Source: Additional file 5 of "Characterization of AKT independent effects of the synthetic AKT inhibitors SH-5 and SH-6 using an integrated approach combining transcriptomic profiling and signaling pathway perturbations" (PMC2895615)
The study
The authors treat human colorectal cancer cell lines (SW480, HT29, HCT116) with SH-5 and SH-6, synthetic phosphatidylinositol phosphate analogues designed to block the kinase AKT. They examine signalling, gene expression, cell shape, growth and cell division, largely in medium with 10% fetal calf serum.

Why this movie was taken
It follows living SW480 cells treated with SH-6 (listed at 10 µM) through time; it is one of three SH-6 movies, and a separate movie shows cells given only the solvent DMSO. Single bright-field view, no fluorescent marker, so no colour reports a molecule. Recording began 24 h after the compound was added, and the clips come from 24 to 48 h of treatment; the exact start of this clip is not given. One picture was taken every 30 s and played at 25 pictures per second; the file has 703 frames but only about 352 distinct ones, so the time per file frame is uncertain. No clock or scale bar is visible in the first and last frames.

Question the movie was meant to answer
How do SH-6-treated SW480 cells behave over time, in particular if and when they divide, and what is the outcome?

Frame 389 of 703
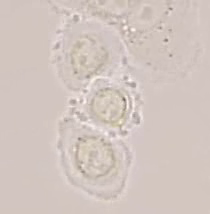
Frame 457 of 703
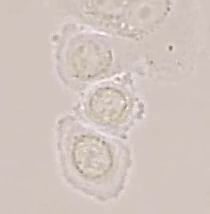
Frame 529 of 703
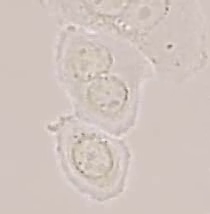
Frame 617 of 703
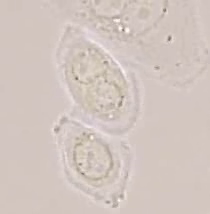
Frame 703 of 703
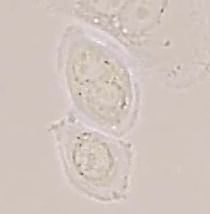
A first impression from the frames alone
Two respread daughters with reformed nuclei rejoin into one apparently binucleate cell long after furrow closure. Seen: the furrow narrows to a neck by frames 117-129. The sisters respread as two bodies, each with one probable nucleus, and a bright border separates them through frame 462. By frame 482 the border is gone, and it does not return through frame 703. Two nuclear outlines then lie inside one smooth cell outline. The border with the lower neighbour stays sharp, so a general focus change is unlikely. Known: cytokinesis can regress after complete furrow ingression when the bridge or its membrane anchorage fails. Inference: the bridge was never cut, and it reopened or the membrane drew back while both sisters were already in an interphase-like state. This points to a defect after ingression, not in mitotic entry or the ring. True fusion of separate cells and a hidden overlapping membrane are less likely but open.

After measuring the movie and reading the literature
Newly divided cancer cells merge back into one
In 3 of 3 selected movies of drug-treated colon cancer cells, a cell divided in two and the halves later merged into one, here almost three hours after division and within minutes, as the paper itself reports; whether the thin link between the halves had ever been cut cannot be seen.

What cannot be tested comes first: without a membrane or midbody marker, nothing here shows directly whether the link between the sisters was ever cut.

The event itself is real, and is the paper's own headline result. In this one SH-6-treated SW480 cell the furrow closes and two round sisters stand apart by frames 117-131. The upper one spreads; the lower stays compact and blebs. A bright line divides them until about frame 465 and is gone by 481, leaving two nuclei in one outline to the end. Border brightness falls from 24.0 to 6.4, while the border with a touching neighbour stays near 20. The fall is centred on frame 473. The trace later creeps up to 11.2, but no line returns. Matching Figure 6C to the movie gives 30 s per file frame, so the border is lost about three hours after division began.

Rejoining is seen in 3 of 3 SH-6 divisions and 0 of 2 DMSO divisions; in the DMSO movie the measured sister border lasts to the end. These are clips chosen by the authors. Frequency, and the link to the drug, rest on the paper's counts of binucleate cells.

The usual explanation is an intercellular bridge that was never cut and reopened. I keep it as the best one, at about 0.75. S6 supports it at first: a stalk with a dark dot spans the gap at frames 197-215. But a check made for this revision went partly against it. At frames 269, 323 and 341 the sisters are apart and no stalk is detected, although the same measure finds it earlier. A change of focus near frame 245 and compression may hide a thin bridge. Fusion after cutting is therefore a live rival at about 0.17. In the main movie and in S4 the sisters lie too close to decide.

The source paper says that the bridge stays stable for up to three hours and that re-fusion follows, and Figure 6C shows this very cell. Figure 6D shows the S6 bridge at 84 min, but I cannot see one at 148.5 min, so 'stable for up to three hours' is stronger than that panel shows. Figure 7 shows that a PLC inhibitor gives a different defect, and Additional file 2 shows little effect on growth or death. Nearest work opened: PKC-epsilon and Aurora B in DLD1 cells and midbody PI(4,5)P2 in HeLa cells. Nothing new is left in the finding; the one open point is whether the bridge had gone before the sisters merged.

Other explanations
1. Fusion of sisters after the bridge was cut or lost (about 0.17): raised after the S6 test, where no bridge is detected at frames 269, 323 and 341 before the merge. Against: sisters only, and a hidden bridge is possible. Needs a bridge marker.
2. Hidden membrane under overlapping sisters (about 0.05): bright field could miss it. Against: one smooth outline for about 110 min, no line returns. Needs a membrane marker.
3. Focus, compression or splice (about 0.01): the neighbour border and its sharpness hold, no picture jump.
4. Furrow regression before ingression ended (about 0.01): two round bodies from frames 117-131.

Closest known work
PMC2895615 (opened; source paper): same cell, event, timing and explanation. Nothing is left as new in the finding.
PMC5192180 (opened in passages): disturbed PKC-epsilon to Aurora B signalling gives abscission failure and binucleate DLD1 colorectal cells, scored live. Same outcome; different trigger, linked to DNA in the furrow.
PMC12886786 (opened in passages): loss of PIPKI-gamma lowers midbody PI(4,5)P2 and raises multinucleation in HeLa; discusses late furrow retraction. Same general kind, genetic.
PMC8699595, PMC12217976, PMC4830538, PMC5943338: search openings only, not opened; abscission delay or failure from other causes.

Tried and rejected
Focus shift, splice and duplicates checked and rejected. Early furrow regression rejected. Clock settled by matching Fig. 6C. A bridge in this movie looked for: not resolvable. My earlier use of S6 as plain proof of a lasting bridge was withdrawn after checks. A link between rejoining and the end of blebbing was considered: rim activity of the lower sister falls 12.4 to 3.0 (n = 1 cell), but the upper sister's rim also falls, 5.3 to 2.9, after a rise during the event, while neighbour and top cell do not change; since it may just be spreading, and control daughters bleb too, no claim is made. Search for other SH-5/SH-6 reports of binucleation gave only the source paper.

